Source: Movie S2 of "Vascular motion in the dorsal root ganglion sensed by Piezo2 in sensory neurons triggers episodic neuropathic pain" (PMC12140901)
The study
The authors use in vivo calcium imaging of lumbar DRG in anaesthetised mice with spared nerve injury (SNI: two of the three sciatic branches ligated and cut, sural nerve spared). They ask what underlies "clustered firing", their earlier term for neighbouring sensory neurons activating together.

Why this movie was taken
To compare active neurons with neurons whose axons are uninjured. Green is the calcium sensor GCaMP6 (GCaMP6s, expressed in sensory neurons; brighter when calcium rises). Red is DiI, a tracer injected in the paw after SNI, 5 days before recording, to label neurons with intact axons. Printed text reads "Neurons with intact axons" (red) and "Neurons with injured axons" (green). Single panel, 4x objective; the paper says blood vessels look dark in this setup. Frames were typically acquired at 1.25 to 1.67 Hz; no clock or scale bar is seen in the frames supplied. Whether a drug was given in this recording is not stated.

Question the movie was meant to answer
Which neurons show calcium rises, when and where, and how do they relate to the DiI-labelled neurons?

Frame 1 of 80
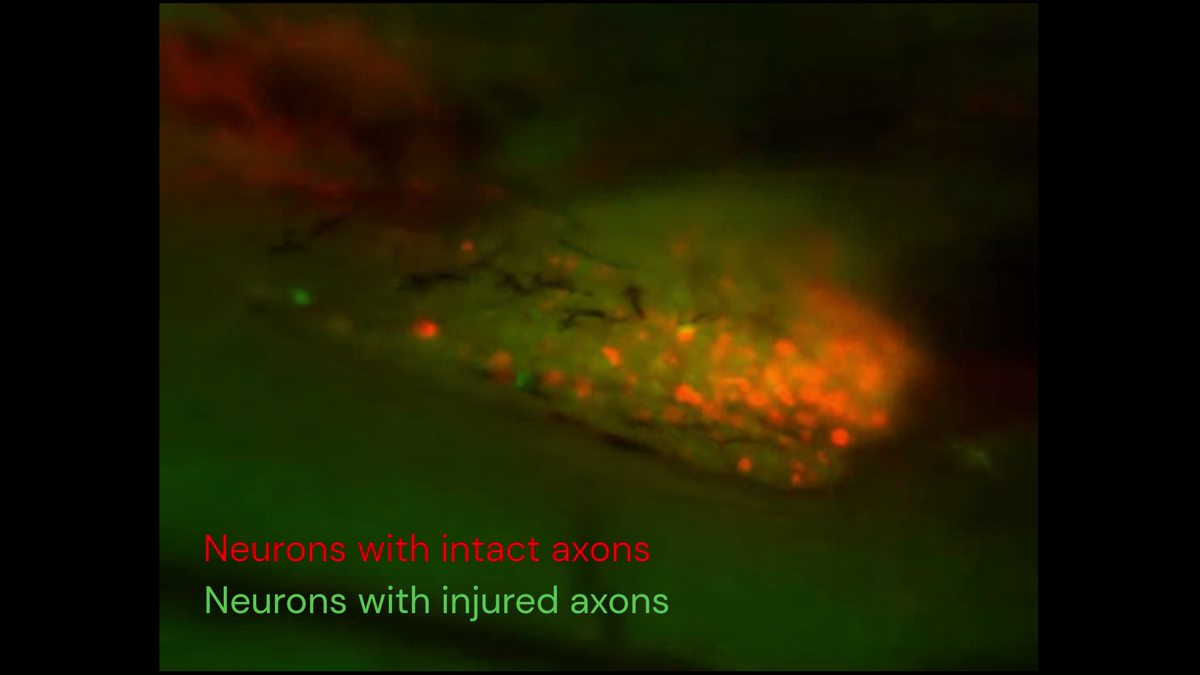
The dorsal root ganglion houses the cell bodies of sensory neurons, each with one axon that splits toward the periphery and the spinal cord. Satellite glia wrap each soma, and no synapses normally link neighbours. Spikes normally start at distant endings, but they can invade the soma and open calcium channels, and GCaMP6s reports that calcium over seconds. After nerve injury, in other work, spikes also arise ectopically at the cut end or in the ganglion itself, and neighbours can become coupled through glia or diffusible signals. In this injury model, norepinephrine from sympathetic fibres that sprout into the ganglion has been reported to drive clustered firing (earlier work cited in PMC12642574). This recording asks whether such activity involves cut neurons, spared neurons or both.

DiI injected in the paw after the injury can reach a soma only along a surviving axon. Labelled somata crowd one end of the ganglion, with a few scattered toward its tapered end, so spared and cut neurons share the tissue. Lack of DiI is weaker evidence: an intact neuron supplying skin outside the injection site would also be unlabelled.

The ganglion looks mostly quiet, with diffuse, low GCaMP6s signal between dark vessels. Two small GCaMP-bright, DiI-poor spots, at the tapered end and along the lower margin, and a bright cap on or against one DiI-labelled soma may mark raised calcium, but one frame cannot separate firing from steady brightness.

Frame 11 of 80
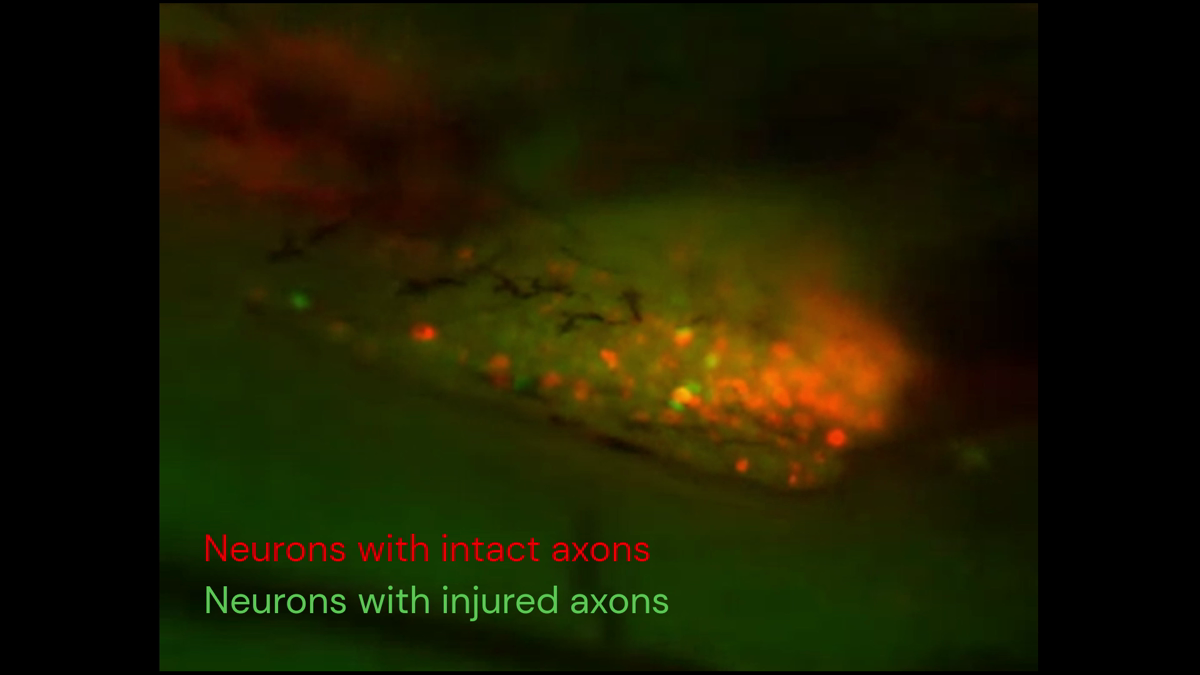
A small group of neighbouring sensory neurons has become active in sequence, which looks like the start of a clustered event. A DiI-poor soma beside a DiI-labelled one raises its calcium first, faintly by frame 3, peaks around frames 6 to 9 and is already declining by frame 11. Its labelled neighbour follows around frames 8 to 9 and is strong by frame 11, when another DiI-poor spot appears on its far side and a separate cell lights up a short distance away. The cluster therefore seems to mix a spared neuron with probable cut ones.

Stepwise recruitment over a few seconds would suit a diffusible signal, such as ATP or sympathetic norepinephrine, or slow coupling through satellite glia better than direct electrical spread, though unequal firing rates or a shared drive could give the same order. Light from an overlapping cell at another depth could also contribute to the labelled soma's signal.

From frames 3 to 5, just as the first soma rises, the dark vessels and the tissue bordering them begin to slide toward the ganglion's lower margin, so mechanical stimulation is another candidate trigger; the order of the two cannot be resolved. The tapered-end spot and the bright cap stay nearly steady, so they are poor evidence of new firing; the lower-margin spot has dimmed.

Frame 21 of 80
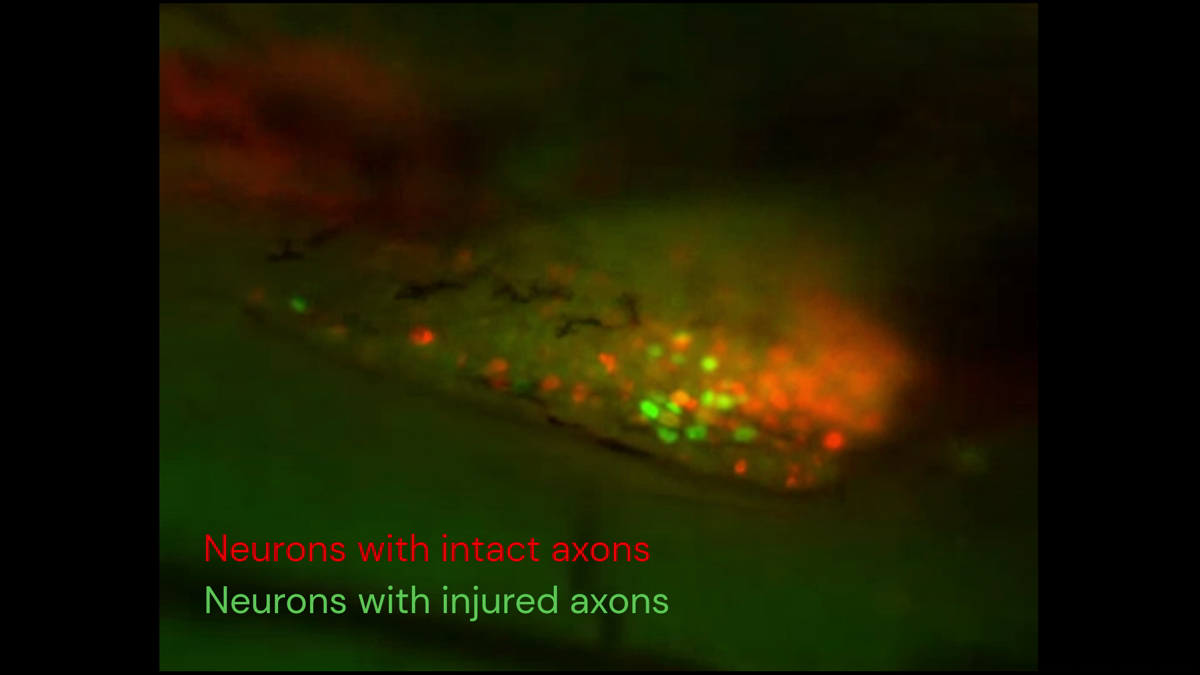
The clustered event has expanded into a local patch of about a dozen active somata, and nearly all the clear recruits are DiI-poor, so probably cut neurons. The separate cell is strong by frame 12, and a new soma on the tapered side of the original pair lights up at frame 14. Several more follow toward the lower margin and beside the dense DiI-labelled group by frame 18, and fainter ones appear by frame 21, including a weakly DiI-labelled soma inside the compact group. Most recent recruits stay bright, suggesting continued firing or slow GCaMP6s decay. The very first soma is back near baseline by frame 20 and the early DiI-labelled neuron is fading, so the earliest participants were transient.

Most DiI-labelled somata, even those bordering the patch, show no clear rise. Proximity alone therefore does not seem enough; cut neurons may be more excitable or more responsive to a local signal, although strong DiI could mask weak calcium rises. Recruitment broadly spreads outward but skips cells, fitting a local signal acting on unequally sensitive neurons.

One DiI-poor spot near the tapered end, far from the patch, flashes at frames 12 to 14 and is nearly gone by frame 16. Local spread is unlikely to reach it so soon, so a separate ectopic burst or a shared drive is plausible, although its unusually fast fall leaves an artefact possible.

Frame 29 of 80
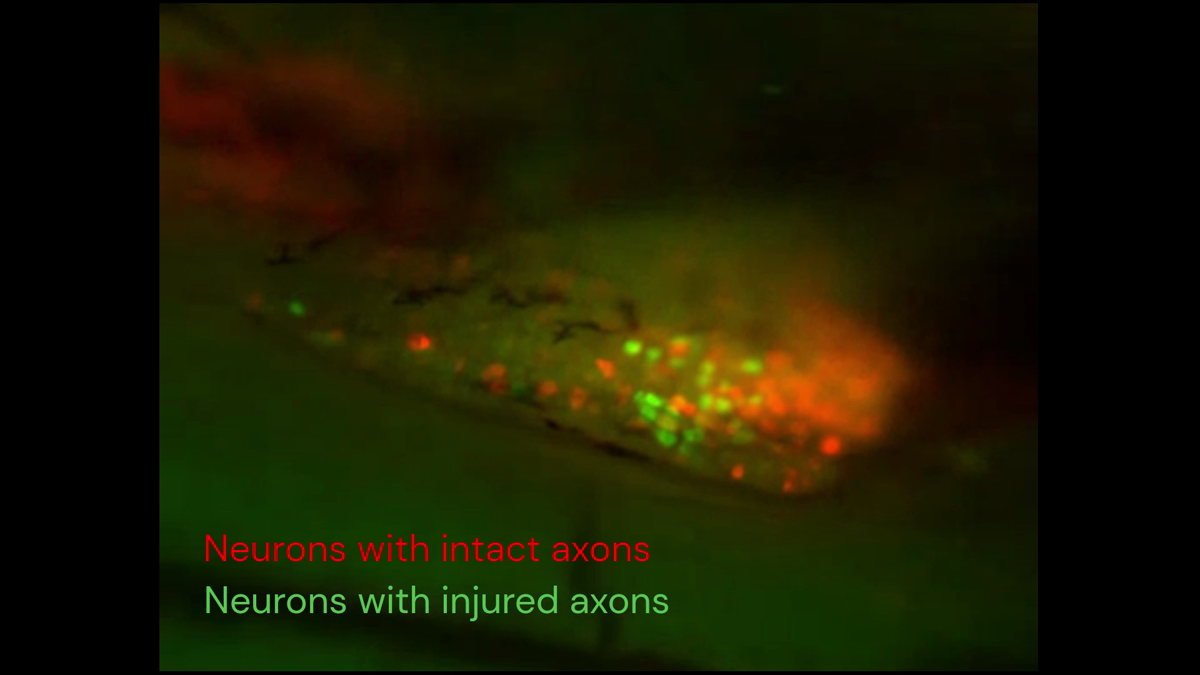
The clustered event is still recruiting neurons at its edges while some earlier participants decline, so the active group is turning over as well as growing, to nearly twenty somata. A DiI-poor soma joins the compact group on its upper side by frame 24. A cell at the edge of the dense DiI-labelled group rises from faint at frame 24 to clear by frame 26. Another at the patch's upper, tapered-side edge, near the vessels, appears at frame 26, is among the brightest by frame 28, and coincides with a small, weakly DiI-labelled soma already present at frame 1, so it may be a spared neuron. The separate early cell dims as a soma just below it rises, the once brightest soma of the compact group falls to about half, and two of the cells toward the lower margin weaken.

These staggered rises and falls argue against one synchronous drive. They could reflect a spreading local signal that triggers limited bursts, although independent ectopic bursts remain possible. Dimming probably means firing has slowed and calcium is being cleared.

Most other recruits remain DiI-poor, but those bordering the labelled group are harder to classify because out-of-focus DiI light overlaps them. Most distinct DiI-labelled somata still show no clear rise.

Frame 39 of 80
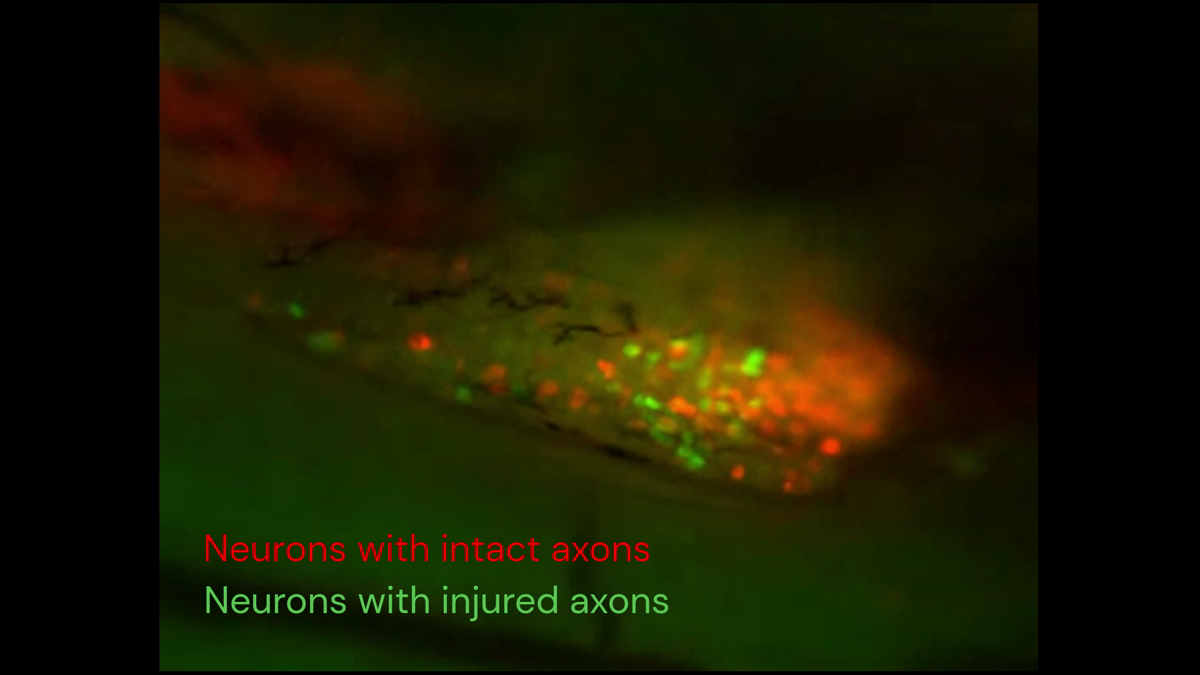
Activity is now moving through the patch and also appearing outside it, with about twenty somata raised together near frames 37 to 39, the most so far. In the compact group, several early DiI-poor somata dim by frame 34, while one upper member stays bright and neighbours nearer the lower margin, rising from about frame 29, become clear by frame 33. This handover fits a local signal passing between cells as earlier bursts end. Beside the dense DiI-labelled group, the already active spot becomes much brighter and taller between frames 33 and 36, probably because an adjacent soma has joined it, and it remains bright.

Two neurons also become active well toward the tapered end: a DiI-poor one near the lower margin by frames 32 to 34, and a broad, dim one that had been brightening faintly and steps up at frames 36 to 37. The broad one lies against a weakly DiI-labelled soma, so its identity is uncertain. Quiet tissue lies between them and the patch, so short-range spread alone is unlikely to explain them; independent ectopic firing or a shared drive is plausible. The other clear recruits are again probably cut neurons, while strongly DiI-labelled somata show no obvious rise.

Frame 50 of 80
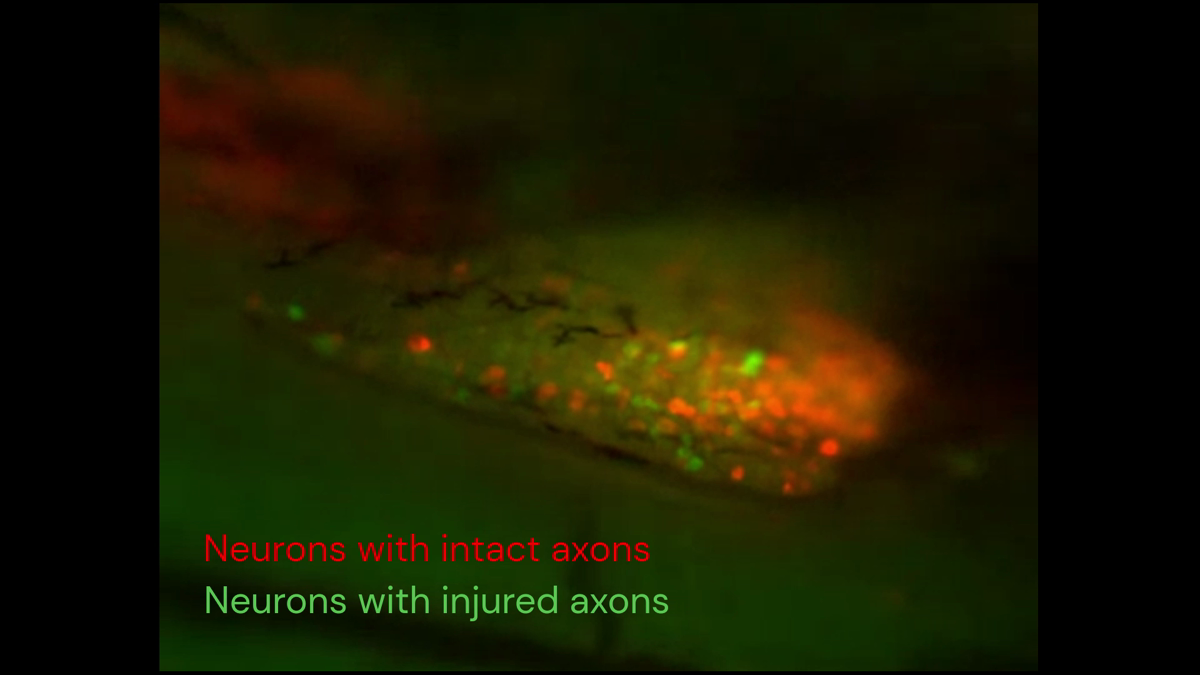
The clustered event is winding down: recruitment has almost stalled, with only a faint DiI-poor soma on the tapered side of the patch still rising, to a peak near frame 42, and most participating neurons are lowering their calcium. The remaining bright somata of the compact group dim gradually from about frame 41 onward, and the upper soma near the vessels and the lower-margin cell toward the tapered end fade as well. The smooth decline fits firing that has slowed or stopped while pumps and exchangers clear calcium, with GCaMP6s lagging behind. Adaptation of each neuron, or loss of a local signal such as ATP or norepinephrine, could end the bursts; the movie cannot separate these.

The slide of vessels and bordering tissue toward the lower margin also stops at about frame 45, as activity falls, which keeps a mechanical contribution possible without proving it.

The pair beside the dense DiI-labelled group stays bright, dimming only slightly by frame 50, so it probably keeps firing. Its persistence, with DiI-labelled somata still sharp, argues against bleaching or focus drift as the cause of the wider fading. Cells thus leave the event at different times, as they joined it. The capped cell's bright part gains contrast, but refocusing could explain that. No distinct DiI-labelled soma shows a clear new rise.

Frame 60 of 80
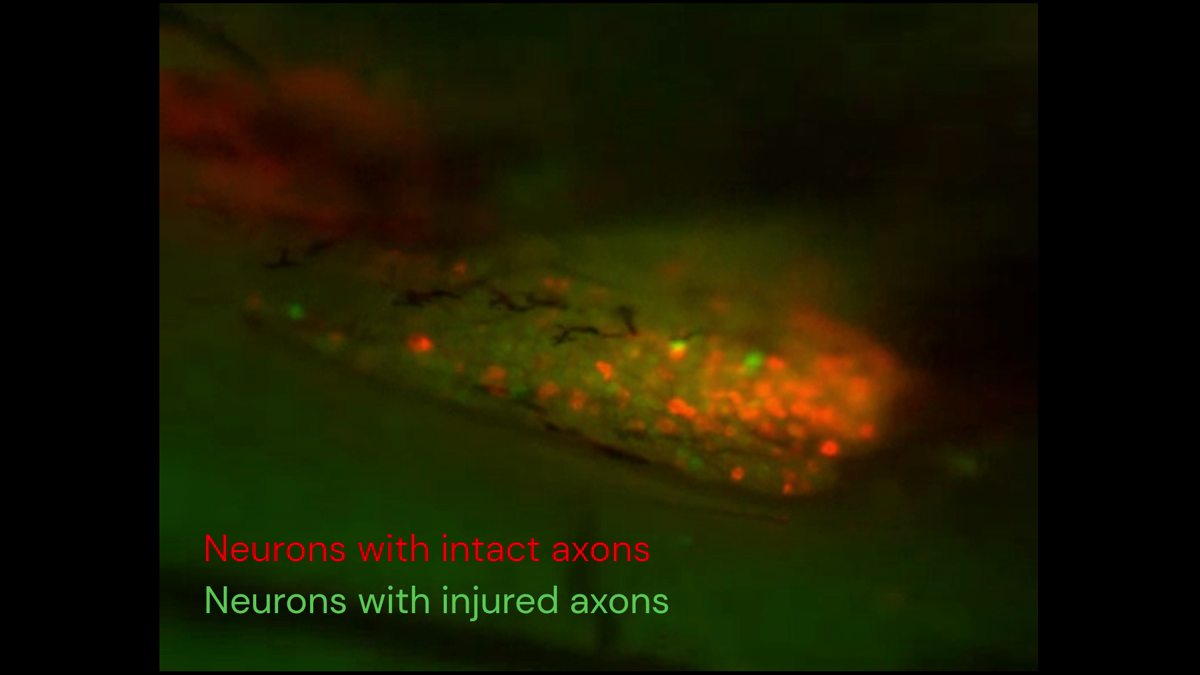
The clustered event is close to finished: calcium keeps falling in almost every participant, and no clear new neuron joins. The compact DiI-poor group sinks nearly to background by frame 60, while the lower-margin cells leave only a faint trace. The pair beside the dense DiI-labelled group now declines too, from about frame 53, and ends as one smaller, dimmer spot at roughly 60% of its peak signal. Its prolonged activity was therefore a longer burst rather than permanent brightness. Firing has probably stopped or slowed in these cells, with calcium clearance and GCaMP6s decay setting the fade.

The broad, dim neuron toward the tapered end fades as well, and the weakly DiI-labelled soma against it becomes easier to see. Some DiI-labelled somata look sharper, and a slight focus shift could exaggerate the later dimming. The tapered-end spot dims a little and the capped cell stays bright, so neither behaves like a participant in this event. Distinct DiI-labelled somata still show no clear rise.

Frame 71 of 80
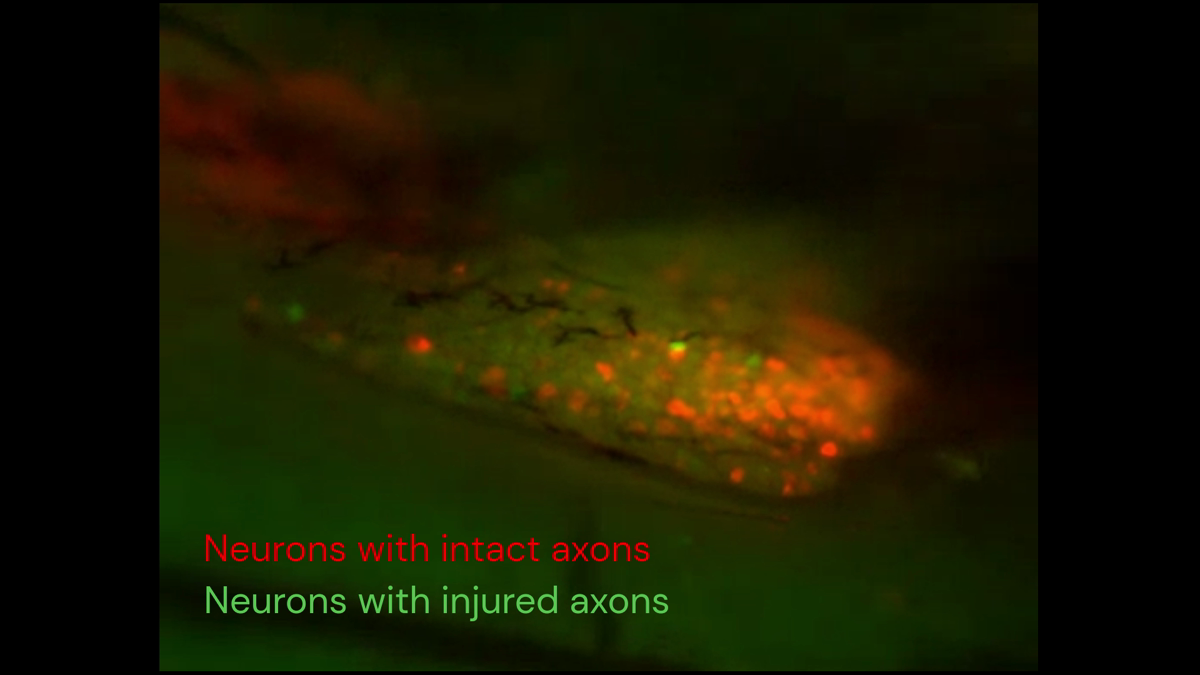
The ganglion has almost returned to its quiet state, with no clear new recruit. The last strongly active site, beside the dense DiI-labelled group, loses calcium gradually from frame 60 and by frame 71 is a dim spot at roughly 30% of its peak signal. The residual signal in the lower-margin cells sinks almost into the background too.

This site's decline since about frame 53 has probably taken some 8 to 10 seconds at the stated acquisition rates, because many displayed frames repeat the previous one. That is longer than GCaMP6s decay after a brief burst would usually last, so firing probably tapered off gradually, or a large calcium load was slowly cleared by pumps and mitochondria.

DiI-labelled somata keep similar sharpness and the capped cell stays bright, so focus shift is unlikely to explain this fade. The tapered-end spot persists but dims slightly, so its calcium may not be perfectly steady. Distinct DiI-labelled somata remain without a clear rise, and no second event has followed so far.

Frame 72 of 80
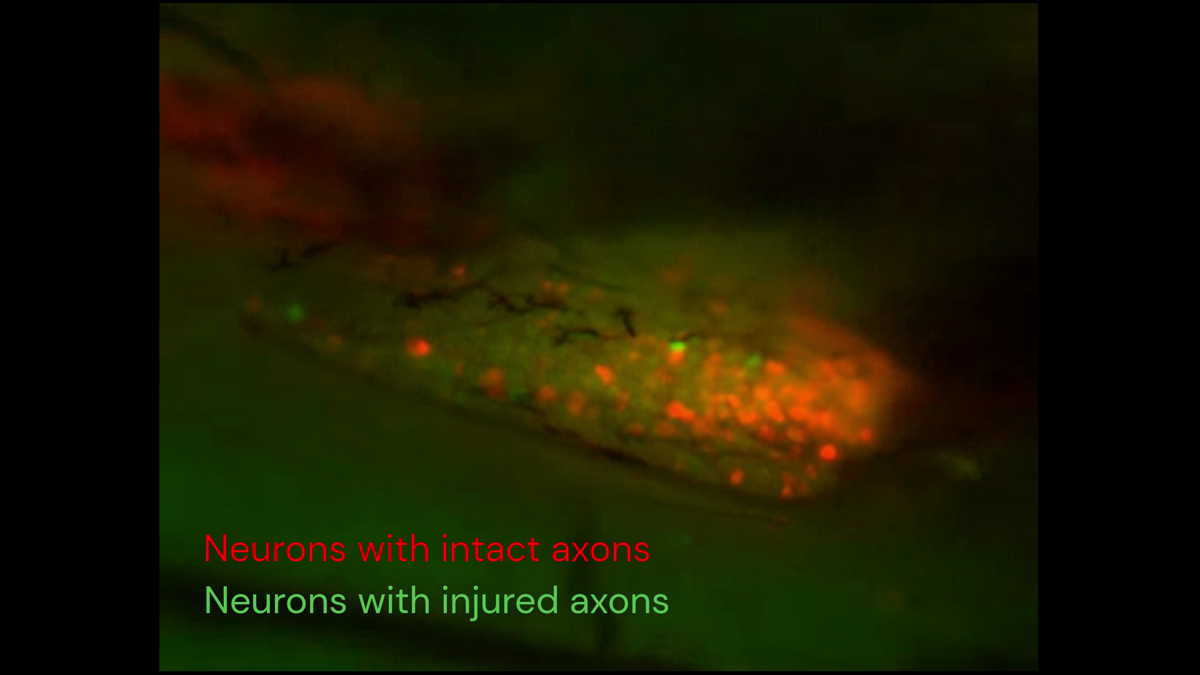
The ganglion stays quiet across this single frame step: no neuron shows a clear new calcium rise, and the last active site beside the dense DiI-labelled group keeps its dim residual GCaMP6s signal. One frame, probably under a second, is too short to tell whether that cell has reached baseline or is still slowly clearing calcium.

The DiI-labelled somata shift slightly together, by roughly a sixth of a soma width, while the GCaMP-bright cells and vessels nearly stay in place, so this is a change in alignment between the two signals, perhaps from breathing or a twitch between exposures, and not cell movement. Similar slips occurred near frames 29 and 45. It matters at the capped cell, where the overlap shrinks and the GCaMP-bright part separates more cleanly from the DiI-labelled soma, so that part could belong to a DiI-poor neighbour. The slip is too small to undo the overlap of the early DiI-labelled participant, although light from another depth remains possible there.

